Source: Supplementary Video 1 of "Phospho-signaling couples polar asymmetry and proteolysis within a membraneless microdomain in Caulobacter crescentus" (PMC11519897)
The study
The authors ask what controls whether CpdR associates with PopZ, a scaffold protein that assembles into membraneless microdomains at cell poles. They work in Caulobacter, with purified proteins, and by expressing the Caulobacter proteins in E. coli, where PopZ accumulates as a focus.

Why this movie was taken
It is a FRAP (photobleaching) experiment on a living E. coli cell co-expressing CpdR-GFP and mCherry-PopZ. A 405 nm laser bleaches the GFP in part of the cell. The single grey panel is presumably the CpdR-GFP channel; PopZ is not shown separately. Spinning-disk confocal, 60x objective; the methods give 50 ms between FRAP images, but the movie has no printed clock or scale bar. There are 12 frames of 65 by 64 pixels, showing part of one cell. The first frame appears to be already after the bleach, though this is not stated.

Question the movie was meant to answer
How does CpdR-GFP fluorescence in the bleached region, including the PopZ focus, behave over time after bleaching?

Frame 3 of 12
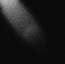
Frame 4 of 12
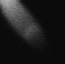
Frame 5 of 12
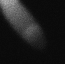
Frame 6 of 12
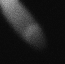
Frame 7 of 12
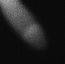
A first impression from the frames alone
The scaffold refills with CpdR-GFP as an inward gradient, so delivery and not unbinding probably sets the pace. Seen: the cytoplasm-facing side brightens first, then the middle, then the tip. The gradient flattens but is still present at the end. Established: if slow release of bound molecules were the only limit and free molecules mixed quickly, all parts of the focus would recover in step. Inference: CpdR probably binds, releases and rebinds on its way through a permeable scaffold. A half-time read from this focus would then report transport along a dead-end rod into a large binding pool, and would understate how fast CpdR unbinds. Distance, uneven bleaching and polar taper also contribute.

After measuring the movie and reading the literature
Delivery probably paces CpdR refilling at PopZ
In the one filmed cell, a bleached bacterial protein refills its polar scaffold from the cytoplasm side toward the tip, and model fits suggest, without proving, that travel into and through the scaffold and not slow release of bound molecules sets most of the refill time.

What was not tested comes first. No half-cap bleach, bleach-size series, pre-bleach frame or PopZ channel exists here, and there is one cell. The off-rate ranking leans on frames 1-3: started from frame 4, slow and fast release fit almost equally well.

Seen, in 1 of 1 cells filmed: CpdR-GFP re-enters the bleached cap as an inward front. The cytoplasm-facing side brightens first and the tip last; a fixed brightness arrives 1.6 to 7.5 frame intervals after frame 1 along the cap. The regions do not share one time course, and at frame 12 the outer cap is still 0.57 of the inner cap. Drift and saturation do not explain it. In stills of apparently the same cell the cap is even at 6 s. A second, bipolar cell shows the same order by eye. The other three movies are simulations.

The front is already published: the source describes a wavefront through PopZ foci and proposes transient holding, and Fig. 2d shows it. What I did not find there is the claim that delivery, and not unbinding, sets the pace.

That claim is a model inference. The gradient alone does not decide it, because slow release with ordinary mobility also gives one. Full profiles favour fast binding: chi-square 160 for 242 points, against 244 or more for off-rates of 0.3 per frame or less. No-binding models fail. Two facts from outside the movie agree. In a closed rod the fast fit refills 1.75 times slower than an unscaffolded pole, and the paper's averages give 1.7. Slow release, refitted, needs a cap about five times brighter than its neck, while population profiles show nearer three. PopZ itself recovers over minutes, so scaffold movement is not the cause.

In the model, tenfold faster diffusion cuts the cap half-time from 10.3 to 1.1 frames, while slowing release to 0.1 per frame at the same binding strength only lengthens it to 12.6. Distance, the binding pool and slow passage through the cap all contribute. I therefore infer that 0.61 s should not be read as a bond lifetime, as one reviewer read a similar value.

Fast binding appearing as slowed diffusion is established theory, and spatial condensate fits exist. What is new is a modest, single-cell application to a PopZ client.

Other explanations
1. Slow release as main pace-setter (about 20%). Against: worse fits from frames 1-3 and excess binding needed. For: from frame 4 it fits nearly as well (109 versus 96), and off-rate 0.1 per frame with ordinary cap mobility also gives an inner-to-outer gradient (0.34/0.48/0.61 versus data 0.23/0.37/0.57), so the gradient alone cannot exclude it. Slow release with instant cap mixing is excluded in forward prediction (0.79-0.88). At the same binding strength, slowing release to 0.1 per frame lengthens the half-time only from 10.3 to 12.6 frames, whereas ten times faster diffusion cuts it to 1.1.
2. Distance, graded bleach and polar taper without scaffold: fails (chi-square 6870; 3973 with a slow cap) but accounts for part of the delay (5.9 of 10.3 frames).
3. Cap dimmer or PopZ thinner at the tip: an even cap at 6 s argues against (by eye); residual effect possible without the mCherry channel.
4. Scaffold itself moving in: against, mCherry-PopZ recovers over minutes (text and Supp Fig 2d).
5. Drift, focus, display scaling: against.
6. Crowding in the cap in addition to binding (about 10% as the main cause): the 0.66 mobility factor allows some; it cannot alone make the cap brighter than the neck.

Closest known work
Nearest: PMC11519897 (source, opened): same movie, reports the wavefront and transient holding; what is left is the position-by-position measurement and the rate-limiting argument. PMC9758202 (opened, passages): reaction-diffusion with clustered immobile sites becomes slowed effective diffusion when binding is fast; same principle, eukaryotic condensates and half-FRAP. PMC8580480 (opened, passages): spatial recovery profiles fitted for internal diffusion; same approach, in vitro droplets. PMC11424094 (opened, passages): theory of supply, internal mixing and interface limits; same question, not PopZ. PMC6451077 and PMC3182251 (abstracts only): pixel-based FRAP with binding; GFP FRAP in E. coli. In 10 searches or fewer no spatial FRAP fit of a PopZ client appeared.

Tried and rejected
Against the reading: off-rate discrimination nearly vanishes from frame 4 (96 versus 109) and is reduced from frame 3; the gradient alone also arises with slow release; with a softer cap edge the best off-rate falls to about 1 per frame (200 versus 219 at 100). First model reaching the clipped image edge fitted badly (5283 of 308 points; with cap mobility 1363) and could not rank off-rates. Direct fits with an instantly mixed cap did not converge and are not used. Half-times of 15, 9.9 and 6 frames from a model with the cell body clamped are replaced by closed-rod values 10.3, 6.0 and 5.9. The two clock estimates disagree (50 versus 100 ms). Pixel size is uncertain, so no absolute diffusion coefficient is claimed. Chi-squares use an assumed error floor and correlated data and are indicative. Figure comparisons are by eye.

